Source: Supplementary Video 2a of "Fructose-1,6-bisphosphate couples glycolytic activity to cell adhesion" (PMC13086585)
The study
The authors use siRNA knockdown in cultured human cells to test whether glycolytic enzymes and metabolites influence focal adhesions, the integrin-based structures that attach cells to the extracellular matrix, and the actin cytoskeleton.

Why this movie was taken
It is the control for a paired movie (2b) of cells depleted of the glycolytic enzyme aldolase A. Human U-2 OS sarcoma cells stably expressing eGFP–paxillin, a focal adhesion marker, were transfected with scrambled control siRNA (siCtrl). They were seeded on Geltrex-coated glass 4 h before the experiment and filmed live by TIRF microscopy, which shows fluorescence close to the glass, at 37 °C. Single panel, one channel, shown with inverted contrast: darker means more eGFP–paxillin signal. One frame every 2 min for 4 h (121 frames; printed clock 0 to 240 min). A scale bar is drawn, but its length is not stated for the movie.

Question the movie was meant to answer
How do focal adhesions form, change and disappear over 4 h in control cells, as a baseline for comparison with aldolase A-depleted cells?

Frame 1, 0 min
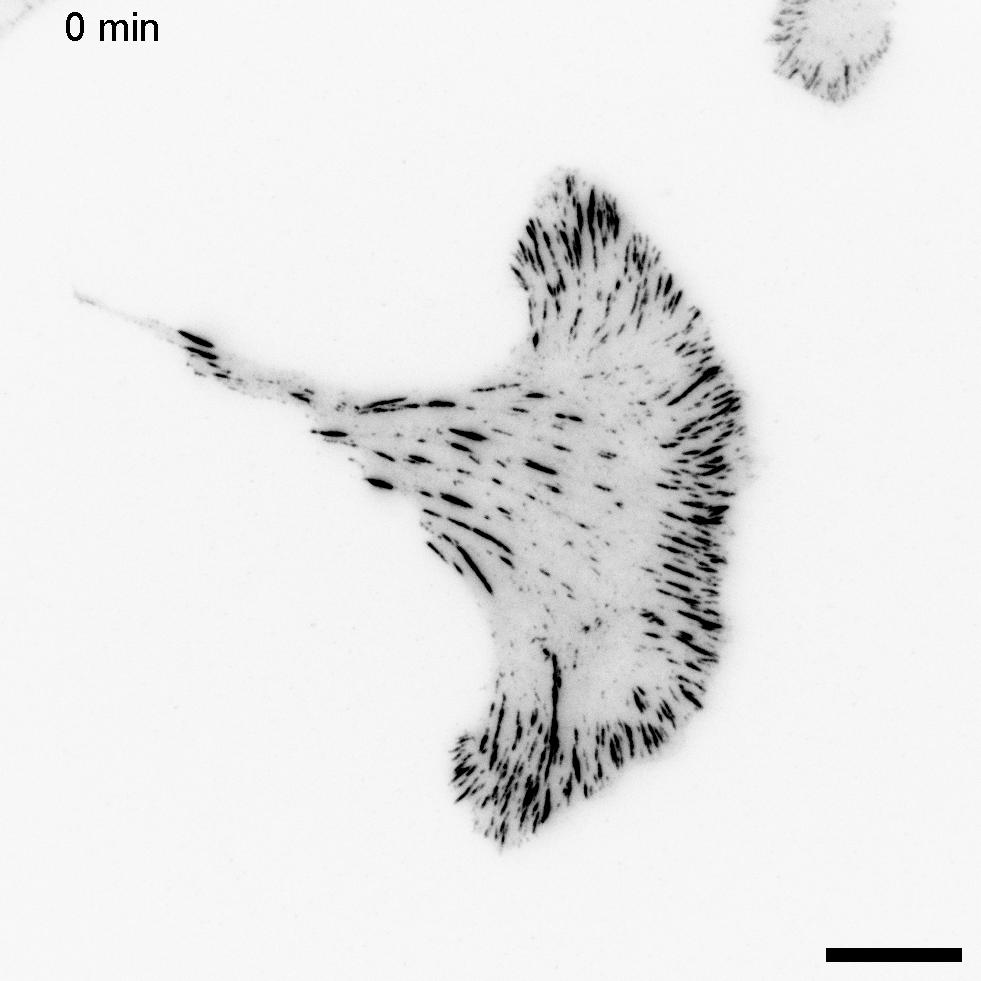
This U-2 OS cell grips its Geltrex-coated substrate through focal adhesions, where integrins bind matrix outside and, through talin, vinculin and paxillin, connect to actin inside. In migrating cells generally, small adhesions assemble under the protruding lamellipodium as actin polymerises; some turn over quickly, while others lengthen and mature as myosin II pulls on attached stress fibres. Adhesions at the rear must eventually disassemble or slide for the cell to advance. eGFP–paxillin reports where these plaques sit near the glass and how much paxillin they hold, not the force they carry. With control siRNA, aldolase A should be intact, so this cell sets the baseline turnover against which its loss will be judged.

Four hours after seeding, the cell is already polarised: a broad, convex front opposes a narrow, drawn-out tail, the shape of a cell probably migrating away from that tail. A dense band of elongated adhesions lines the front and both lateral lobes, pointing roughly perpendicular to the edge, as expected if actin bundles pull them inward. Sparser, thicker plaques beneath the body and tail align with the tail axis, suggesting older, tension-bearing attachments. Few adhesions occupy the zone behind the front, consistent with disassembly there, though one frame cannot show turnover or movement.

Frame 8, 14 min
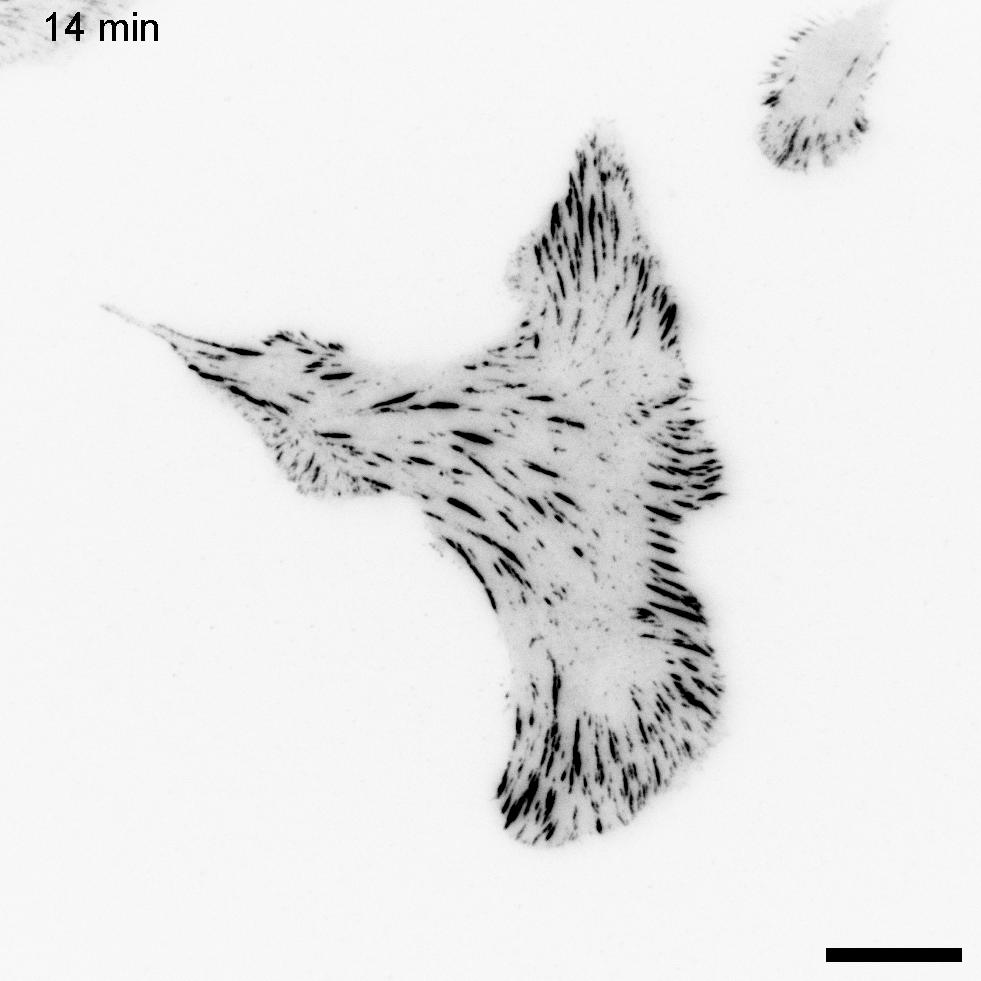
The cell is losing its single front and starting to protrude from its supposed rear, so my reading of steady migration away from the tail was premature. The convex leading edge draws back within minutes at two sites, leaving indentations between lobes. Many small peripheral adhesions vanish there, while fewer, thicker ones hold the lower indentation, probably where contractile actin bundles pull against reduced protrusion. The upper lobe narrows and extends, and its adhesions align with its long axis.

From about 8 min the tail spreads, first on one flank and then on the other, where fine radial adhesions fill the new margin. Nascent adhesions forming beneath fresh lamellipodia would explain this, perhaps through local Rac activation, though actin and Rac are not imaged. Many plaques under the body stay in place and some lengthen, whereas the long streak in the lower lobe thins and shortens. Assembly, persistence and disassembly therefore coexist in one control cell, governed locally.

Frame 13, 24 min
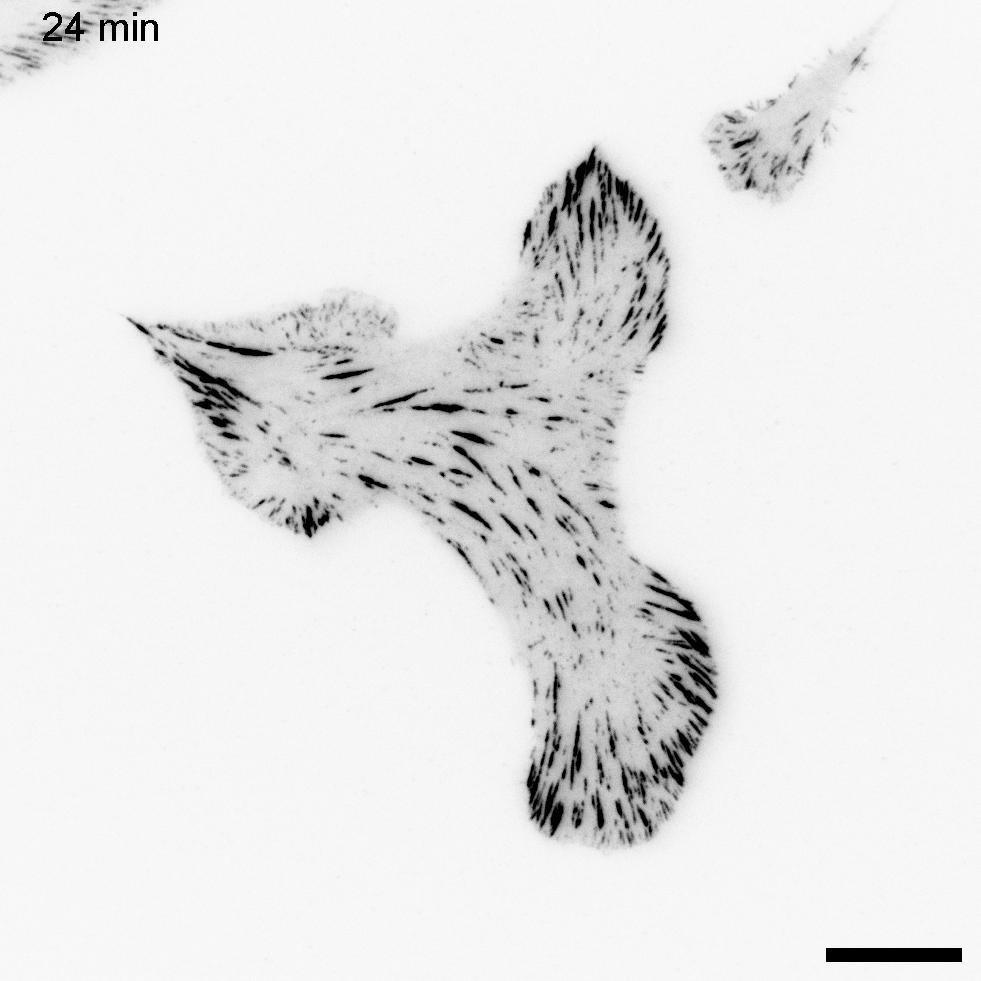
The cell is now dismantling the middle of its original front while building a new one at the former tail, leaving three competing lobes. Between the upper and lower lobes the margin pulls inward, mostly from 16 to 22 min, trailing fine strands that are probably retraction fibres. Its dense radial adhesions shrink and disappear, leaving small remnants along a concave edge. Myosin-driven contraction with too little new protrusion would explain this, though disassembly could equally have come first and released the edge.

At the tail, the lower flank fans out by 20 min and its fine adhesions thicken at the corner by 24 min, consistent with maturation under tension; the opposite flank follows with a fresh lamella holding only tiny, faint adhesions. The upper lobe broadens and rims itself with stronger plaques. Many long body plaques barely move, so they probably anchor the cell while its edges reorganise, and a few short new plaques appear near the base of the lower lobe, away from any protruding edge.

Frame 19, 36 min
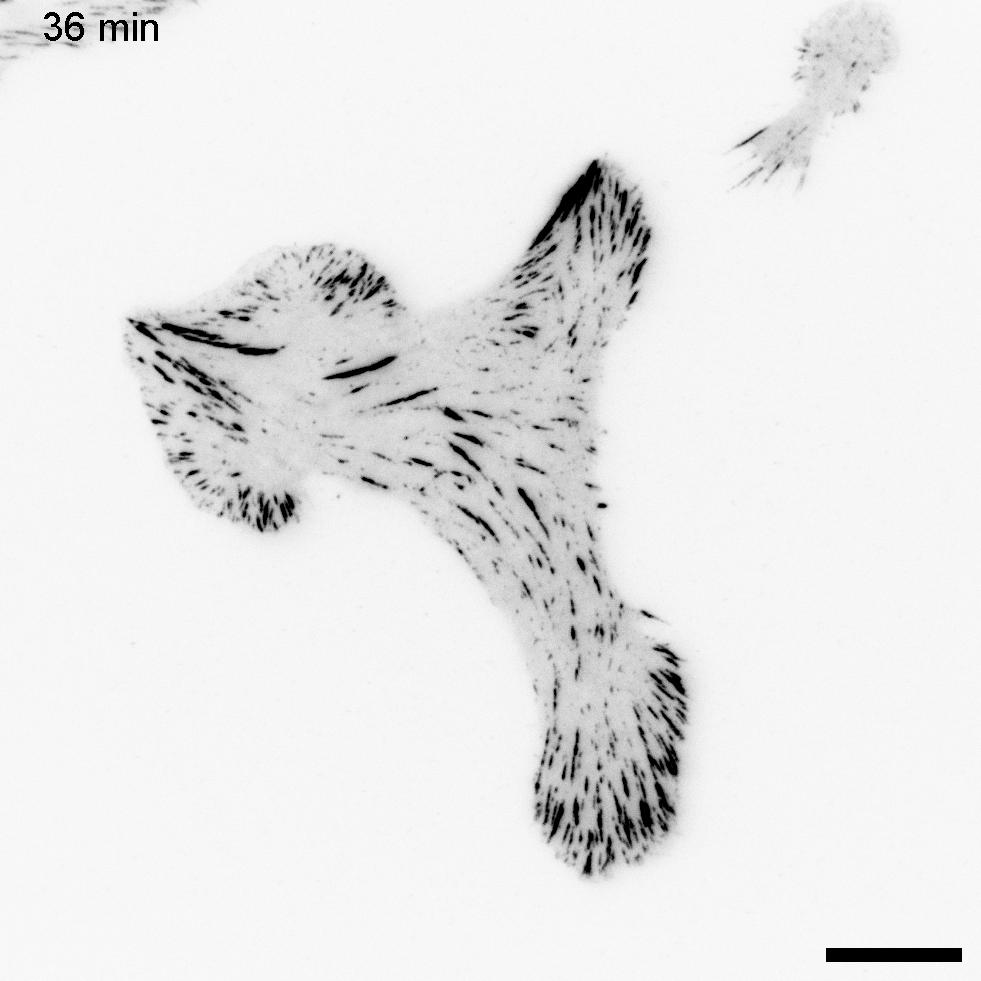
The cell is turning its former tail into a protruding end while the two lobes of its old front narrow. The upper tail lamella, faint and sparsely attached at 24 min, gains distinct radial plaques within a few minutes and keeps advancing as they thicken. This fits nascent adhesions maturing as actin bundles engage them. The opposite flank bulges outward too, although its corner nearest the body draws back.

Both old lobes lose ground along their outer flanks, and the concave edge between them recedes further. At the lower lobe's shoulder, one plaque is left on a trailing strand, so detachment there lags behind retraction. Plaques along the upper lobe's inner edge consolidate into a dense band, probably at the end of a tensed peripheral actin bundle. Under the body, several plaques lengthen or thicken while others shrink, so these anchors are persistent but not static.

The small neighbour repolarises faster: by 34–36 min its thin tail has become a rounded lamella, while its old front collapses to spiky adhesions.

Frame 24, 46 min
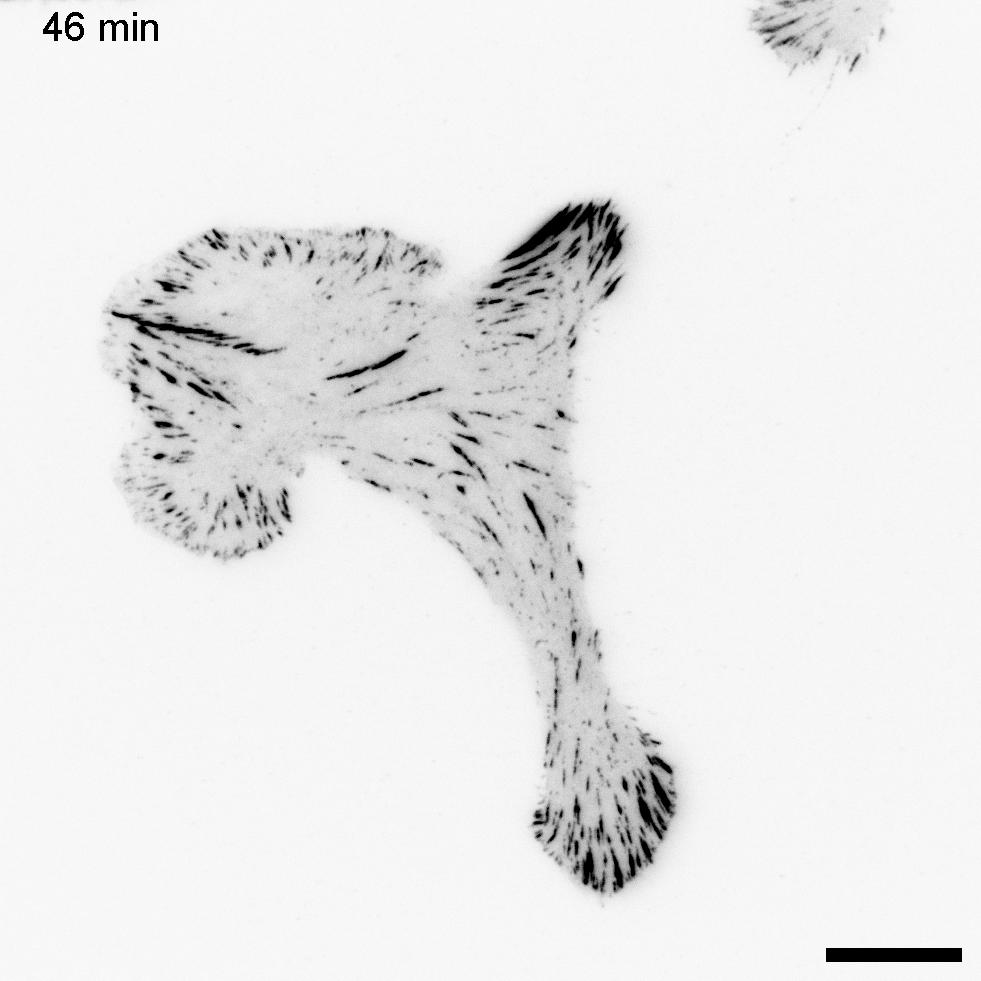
The cell now protrudes mainly from its former tail, strengthening the case for polarity reversal. The upper lamella spreads toward the old tail tip by 42 min, laying down short radial adhesions at its advancing margin. Dense plaques at its shoulder weaken and disperse as the edge moves beyond them, the assembly-then-disassembly cycle expected behind a lamellipodium. The lower flank lags, then pushes out a finely adhered lamella at 44–46 min. Membrane also passes the pointed tip, whose long plaques thin but persist, so old anchors do not prevent new protrusion.

The old front still holds on. The upper lobe shortens while its plaques crowd together and tilt, probably through inward sliding or turnover biased toward their inner ends under actomyosin pull. The lower lobe's neck narrows and its stranded plaque disappears, yet its tip remains strongly attached and even edges outward.

The neighbour releases its spiky adhesions and moves away, trailing a thin retraction fibre.

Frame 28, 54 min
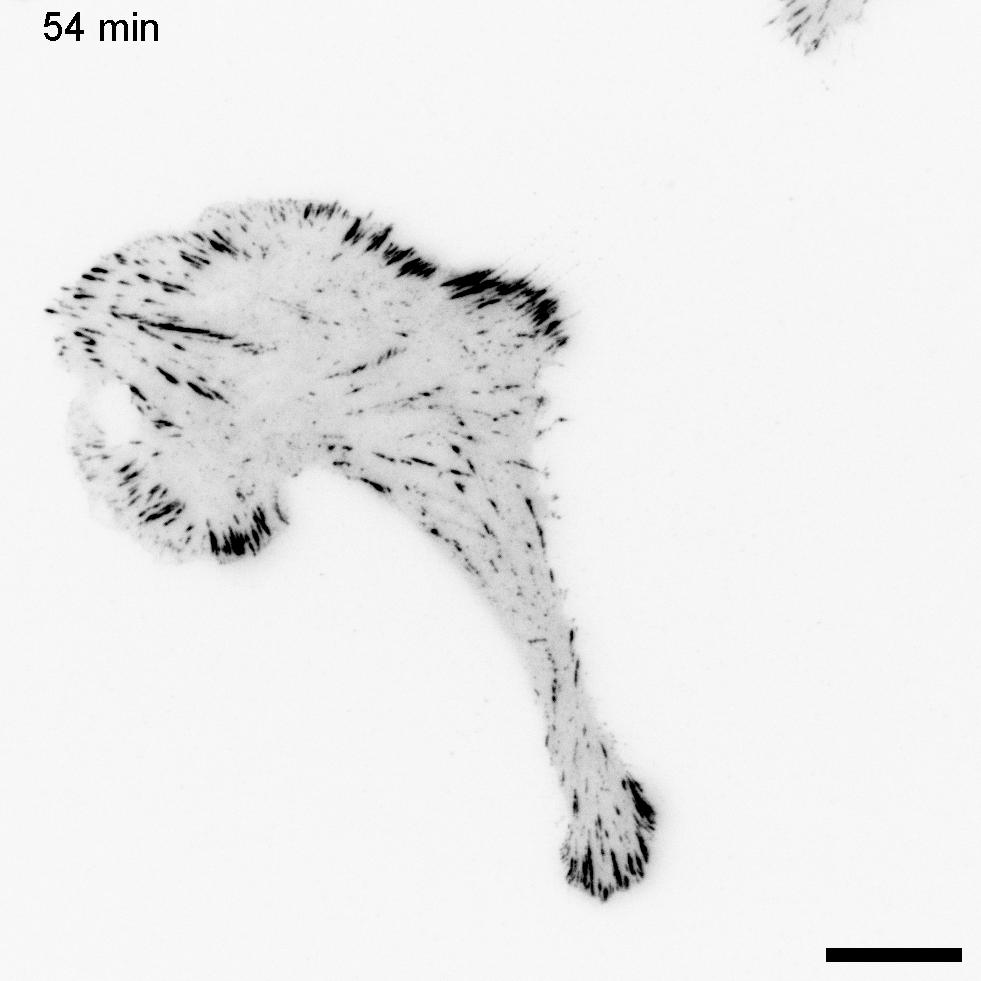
The polarity reversal is now well advanced: the cell pulls in the upper lobe of its old front while its former tail spreads ahead. The upper lobe shortens steadily and its plaques compact into a dense band that retreats with the edge, with fine retraction fibres beyond it. Sliding under actomyosin pull, or disassembly outside with reassembly inside, would both explain this. The neighbouring upper lamella thickens its plaques beside the closing notch, so the two margins nearly form one arc, perhaps sharing a contractile actin bundle.

The lamella at the old tail tip passes well beyond the long anchors, and its new plaques strengthen as the anchors thin. The lower flank sends a thin, sparsely adhered arm around a patch of glass that no part of the cell has yet covered in this movie, and closes it off by 54 min. A spot where matrix is poor would explain the detour, though membrane arching over it would look equally empty in TIRF. Under the body, the longest plaque breaks up and fades, so anchors that lasted tens of minutes do turn over. The lower lobe narrows, yet its tip holds, probably stretching its neck.

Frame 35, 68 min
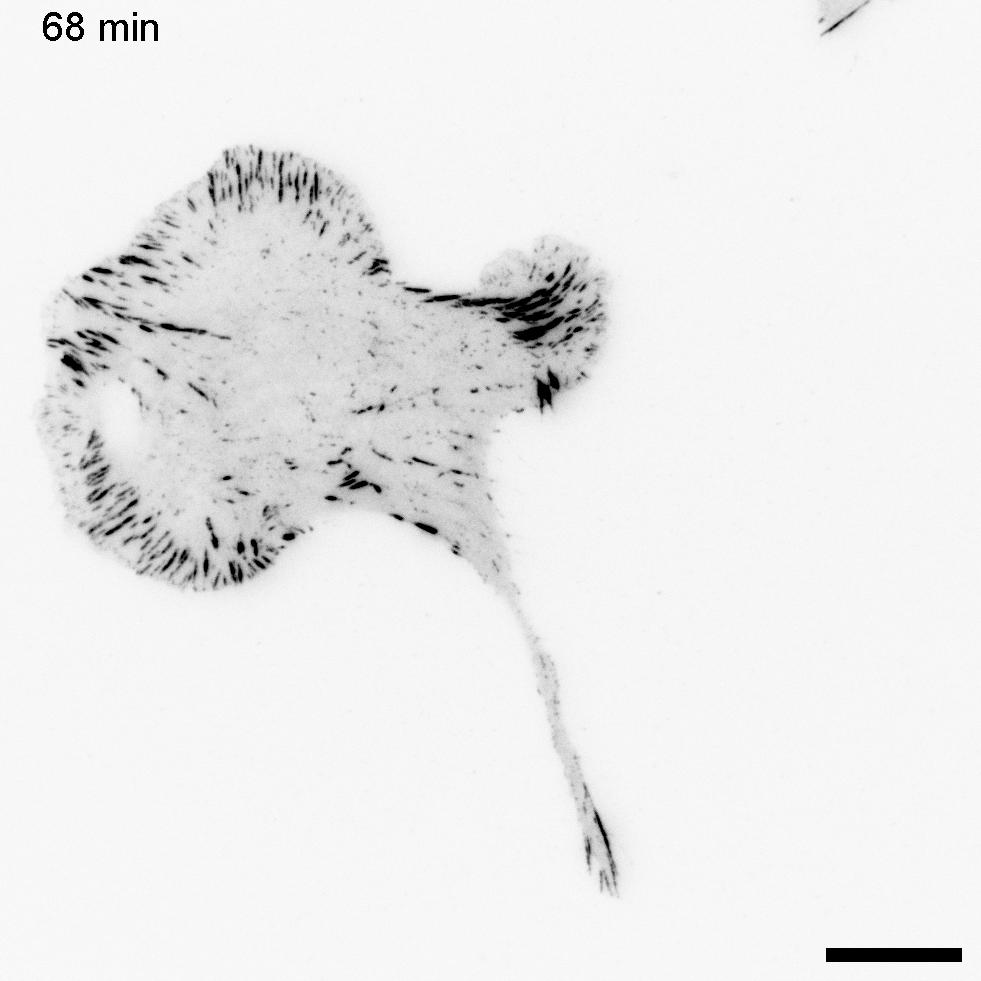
The cell converts the lower lobe of its old front into a trailing tail, which strongly supports polarity reversal; the centre of its outline has by now shifted about half a cell width away from the old front. The lobe's neck thins to a strand and its broad tip collapses, losing most plaques, but the last few hold the tip almost in place. These survivors are long and aligned with the strand, as expected of anchors loaded by retraction.

The former tail keeps spreading. Its upper lamella bulges outward with fresh radial plaques, its lower flank fills the notch beside the body at 56–60 min, and the arm outside the gap widens and fills with adhesions. Between the upper lamella and upper lobe the margin turns concave, and its plaques tilt parallel to the edge, strengthening the case for a shared contractile actin bundle there.

The upper lobe is not simply being withdrawn, as I had suggested: from about 66 min it protrudes a finely adhered lamella beyond its compacted plaques, so protrusion can probably restart where strong adhesions persist. A corner plaque on its flank also thickens after a small protrusion there.

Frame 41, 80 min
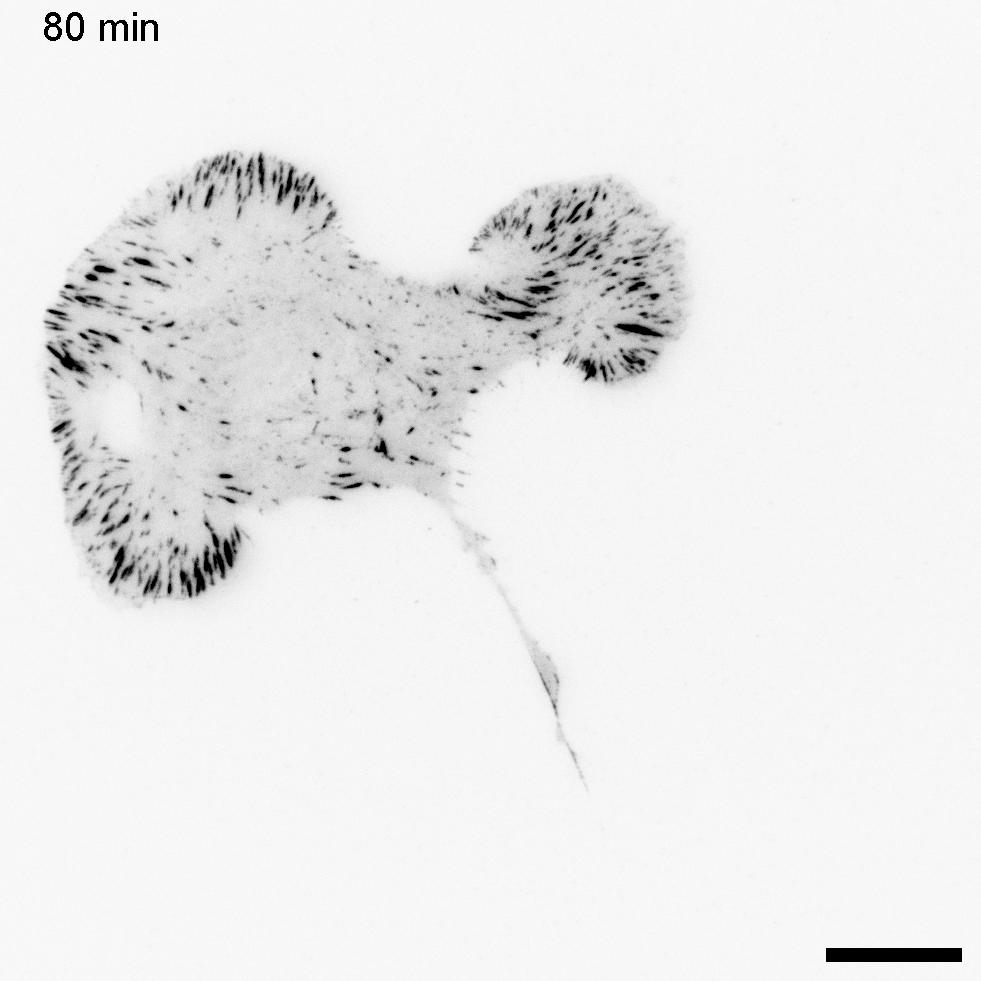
The cell now has two opposing protrusive ends, so the polarity reversal I called well advanced looks more like a contest. The upper lobe of the old front regrows into a broad fan, advancing steadily away from the body. Its crowded plaques break up and disperse as new radial adhesions form beneath the expanding lamella, and one near the lower corner grows long and thick, probably under tension. Meanwhile the former tail's outer margin stalls or draws back slightly, and from about 76 min its flanks retract toward the body while their plaques thicken.

Between the two ends, the concave margin loses its edge-parallel plaques, mostly from 76 to 80 min. Its floor hardly moves; the bay widens because the former tail's flank pulls back beside it. The shared contractile bundle I proposed has probably lost its anchorage or been remodelled.

The lower lobe's trailing strand gives way gradually: its last anchors merge into one thinning streak that shifts toward the body and fades as the tip shortens, fastest after 78 min. Sliding, or loss at the far end with reassembly nearer the body, could each produce this. A plaque at its base, left outside the retreating body edge by 74 min, also disappears, so detachment again lags behind retraction.

